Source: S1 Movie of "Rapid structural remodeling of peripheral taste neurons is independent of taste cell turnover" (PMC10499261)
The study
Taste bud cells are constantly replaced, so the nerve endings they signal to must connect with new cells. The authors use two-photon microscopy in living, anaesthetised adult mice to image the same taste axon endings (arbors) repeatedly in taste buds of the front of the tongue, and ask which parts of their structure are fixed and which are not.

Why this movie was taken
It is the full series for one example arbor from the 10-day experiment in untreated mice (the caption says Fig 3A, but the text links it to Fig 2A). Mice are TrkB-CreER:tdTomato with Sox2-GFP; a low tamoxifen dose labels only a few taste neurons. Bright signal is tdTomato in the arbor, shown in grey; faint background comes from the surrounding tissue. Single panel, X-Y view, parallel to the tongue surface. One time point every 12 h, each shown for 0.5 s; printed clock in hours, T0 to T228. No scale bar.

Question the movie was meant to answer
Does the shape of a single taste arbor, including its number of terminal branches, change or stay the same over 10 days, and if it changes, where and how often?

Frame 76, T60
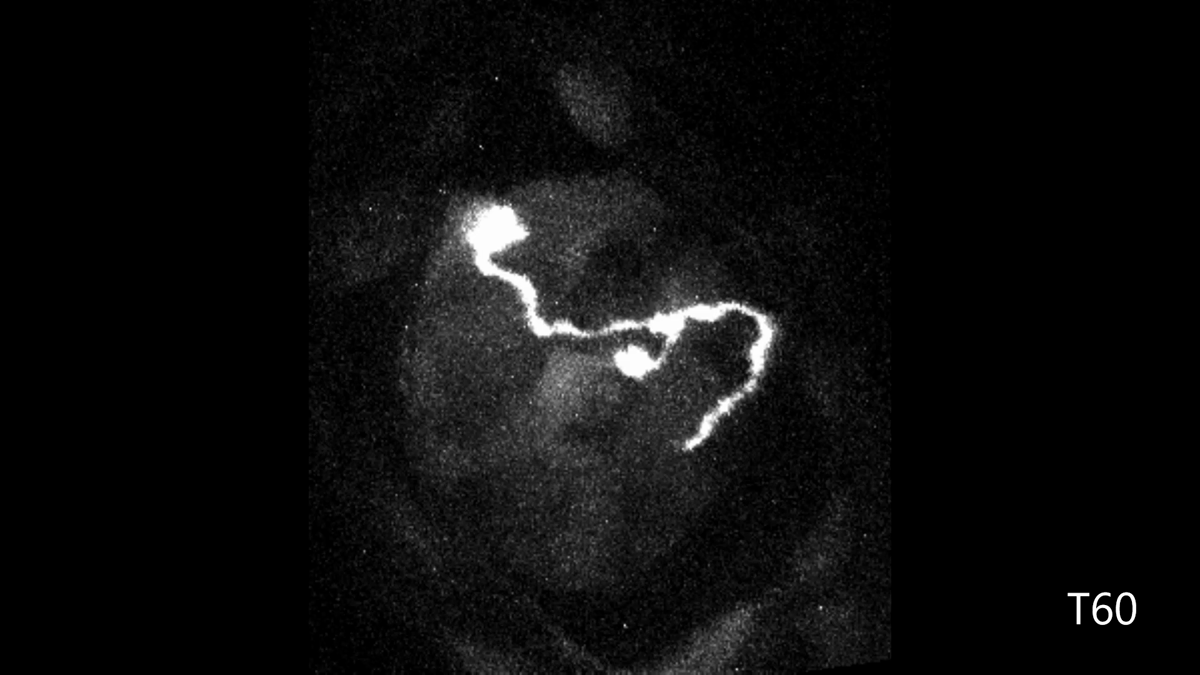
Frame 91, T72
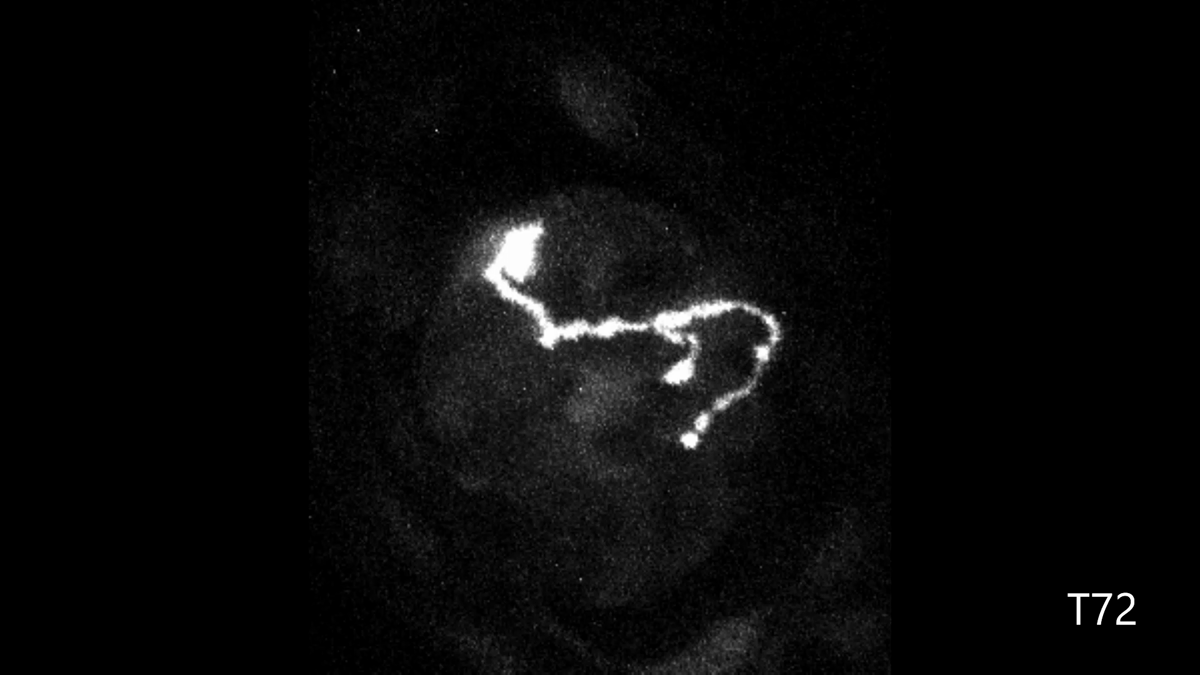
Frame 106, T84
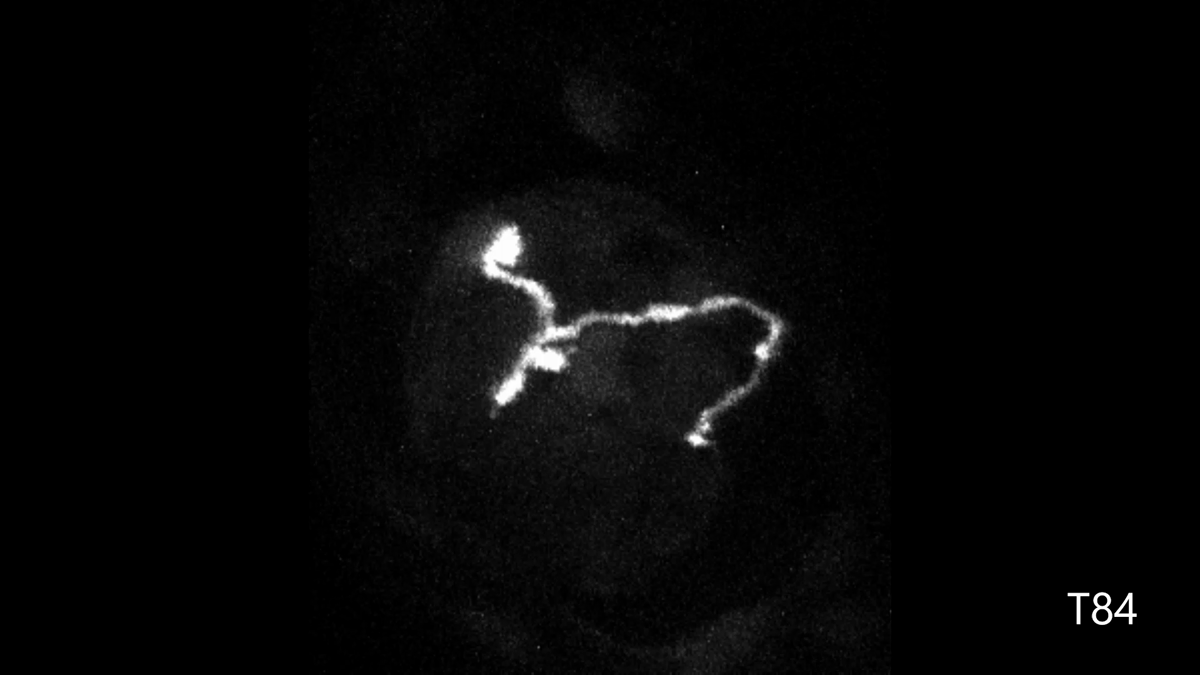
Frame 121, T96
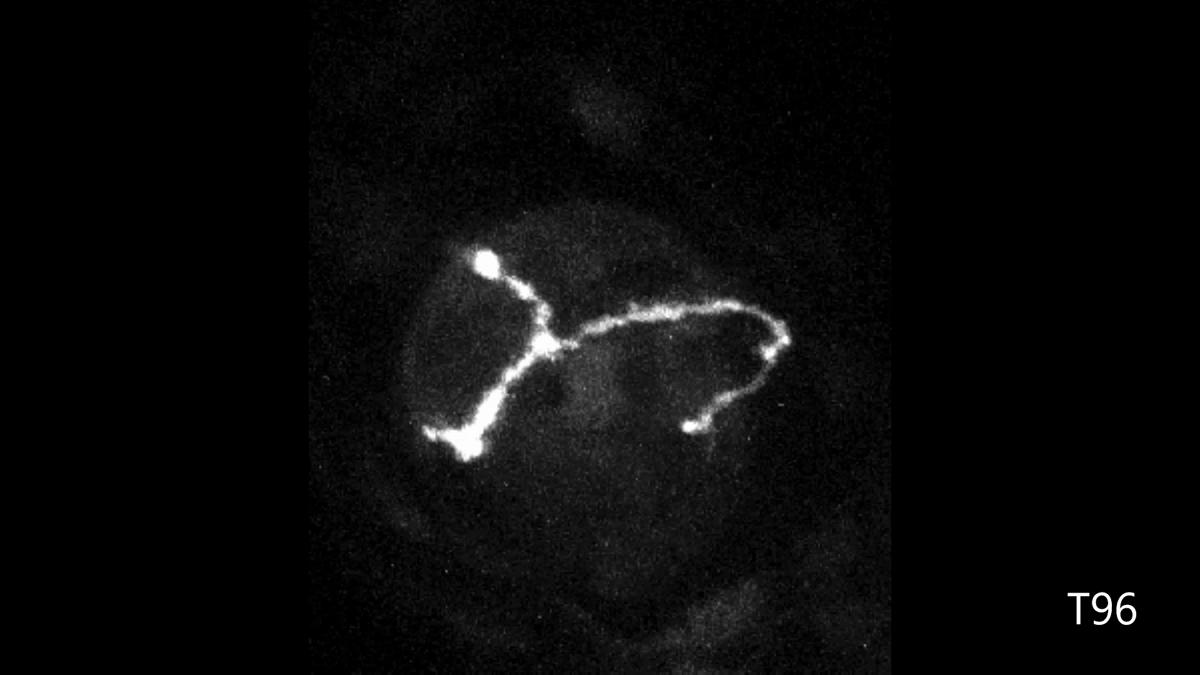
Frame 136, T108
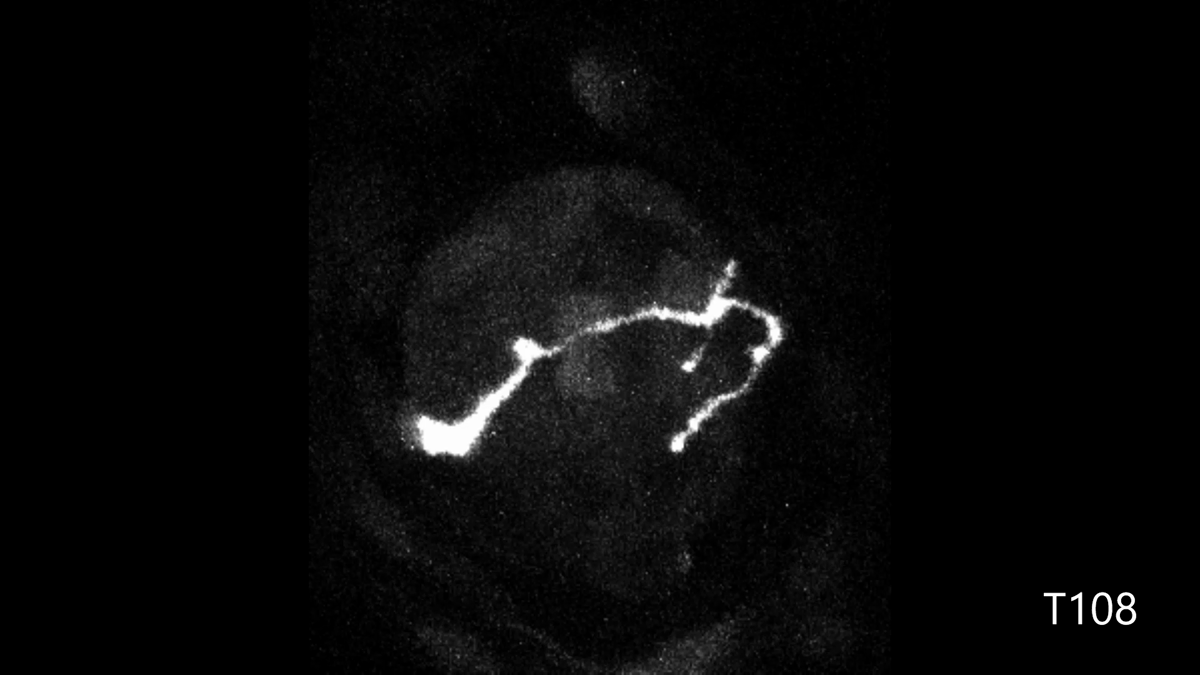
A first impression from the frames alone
A major ending present since T0 shrinks stepwise to a knob on a beaded stalk, then disappears with its stalk. Seen: the edge mass is large at T60, smaller at T72 and T84, a round knob on a thin beaded process at T96, and gone at T108, with only a stub left at the junction. The stub smooths into a plain bend by T120. The stalk lies fairly flat in the view, so its loss is harder to blame on tilt than the loss of an upright mass. Established: at developing neuromuscular junctions, eliminated axon branches shrink progressively and end in retraction bulbs before withdrawing. Inference: a mature taste axon may dismantle a major, long-held ending in a graded way over about two days, unlike the fine processes that come and go within 12 h. That would suggest two classes of loss: quick withdrawal of exploratory sprouts and slow dismantling of an established ending, perhaps after its partner cell ages or dies.

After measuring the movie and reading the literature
Taste nerve branch narrows, then retracts completely
One branch of a taste nerve ending became a bulb-tipped stalk and was gone 12 hours later, a retraction that the source paper already marks in its own figure and describes across many endings.

One taste axon ending at the bud margin is lost in this movie, but its stepwise shrinkage beforehand is not established by the movie. No z-stacks or second movie were available, and a control I ran counts against the size series.

The loss is clear: at T96 a round knob on a beaded stalk, at T108 only a stub, by T120 a bend. Thick area in that window is zero from T108 on at every threshold tried. This is 1 ending in 1 arbor, sampled every 12 h.

With a fixed grey level the mass falls from 3360 px at T60 to 2717, 1452, 773 and 0. Scaled to the descending limb of the same arbor it goes 2555, 3417, 2710, 2079, 0. The first step reverses; the second and third remain. But the lower-left ending, which survives to the end, also falls to 0.61 of its area in 24 h, the same as the edge ending from T72 to T96. With the fixed level the edge falls to 0.28 and the control never below 0.72. T84 is dim and the limb is dim at T84 and T96, so the two scalings err in opposite directions. The edge mass also dipped at T36 and recovered.

The branch is not flat. In the paper's YZ views it is mostly upright, by eye 14-15 µm tall at T84, 11-12 µm and thinner at T96, a stub at T108. These views exclude tilt as the cause of the loss and give one independent step of thinning.

The event is already published. Fig 2A marks this branch and states that it retracted. The authors counted 61 instances of swelling in 12 arbors; 90% were followed by retraction, which took 12 to 108 h. They compare this with motor axons and argue that a dying taste cell is not required; blocking new cell entry left the gain and loss rate unchanged. Remaining figures, including S1 to S3, do not alter this.

Two classes of loss remain a question. Two of two old endings decline over several images, but the single large young ending, 2420, 2112, 1953 then 317 px, fits neither class. Cause and taste cell contact are untested. This is ordinary retraction, reported in the source.

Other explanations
1. Tilt, focus or cropping hides the branch at T108. For: upright branch, so XY outline depends on angle. Against: YZ at T108 shows only a stub while the neighbouring branch stays tall. About 2%.
2. The loss is real but the graded shrinkage is mostly projection, display scaling or normal fluctuation. For: the persisting ending shows the same 24 h ratio, 0.61, without loss; the T60-T72 step reverses; T36 dip recovers. Against: fixed-level ratio 0.28 against a control minimum of 0.72, T96 knob, YZ thinning. About 35%; it concerns the size series only and is compatible with ordinary retraction.
3. Old endings form a separate slow class of loss, perhaps after the partner cell dies. For: 2 of 2 endings present at T0 decline over more than one image. Against or undecided: the one large young ending measured, born T108, goes 2420, 2112, 1953, 317 px over T132-T168, which fits neither class; authors find bulb retractions about every 2 days per arbor, too often for cell death alone, and no effect of blocking new cell entry on gain/loss rate. No taste cells labelled. About 6%.
4. Material from the edge ending is redirected to the lower-left ending growing at T84-T108. For: coincident timing, 1 event. Against: nothing tracks material; concurrent growth and retraction is general in the paper. Cannot tell.

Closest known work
Nearest: PMC10499261 (source, opened in passages and figures): same branch, same event, same bulb-before-retraction reading. Left as new: nothing about the event; only an untested question about branch age and speed of loss. PMC11642993 (opened in passages): same method, taste terminal branches retract and grow within 48 h; no bulb analysis seen. PMC3383738 (opened in passages): developing neuromuscular junction axons withdraw with bulb tips, shed cytoplasm and can reverse; differs in age and tissue and in having competing axons. PMC10929424, PMC12132963, PMC4697083 (abstract openings only): taste innervation loss or reconnection, not single-branch retraction.

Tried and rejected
Fixed-level area alone: not accepted, because brightness varies and T84 is dim. Limb-normalised area: the T60-T72 step reverses, and the T72-T96 fall equals the largest 24 h fall of a persisting ending, so it cannot prove graded dismantling. Normalisation is itself imperfect because the limb is dim at T84 and T96. Hidden remnant at T108: none at 5x gain. Tilt as cause of loss: rejected with the YZ row. Age and speed: central and right windows were first overlapping, then separated; still too few endings for a verdict.

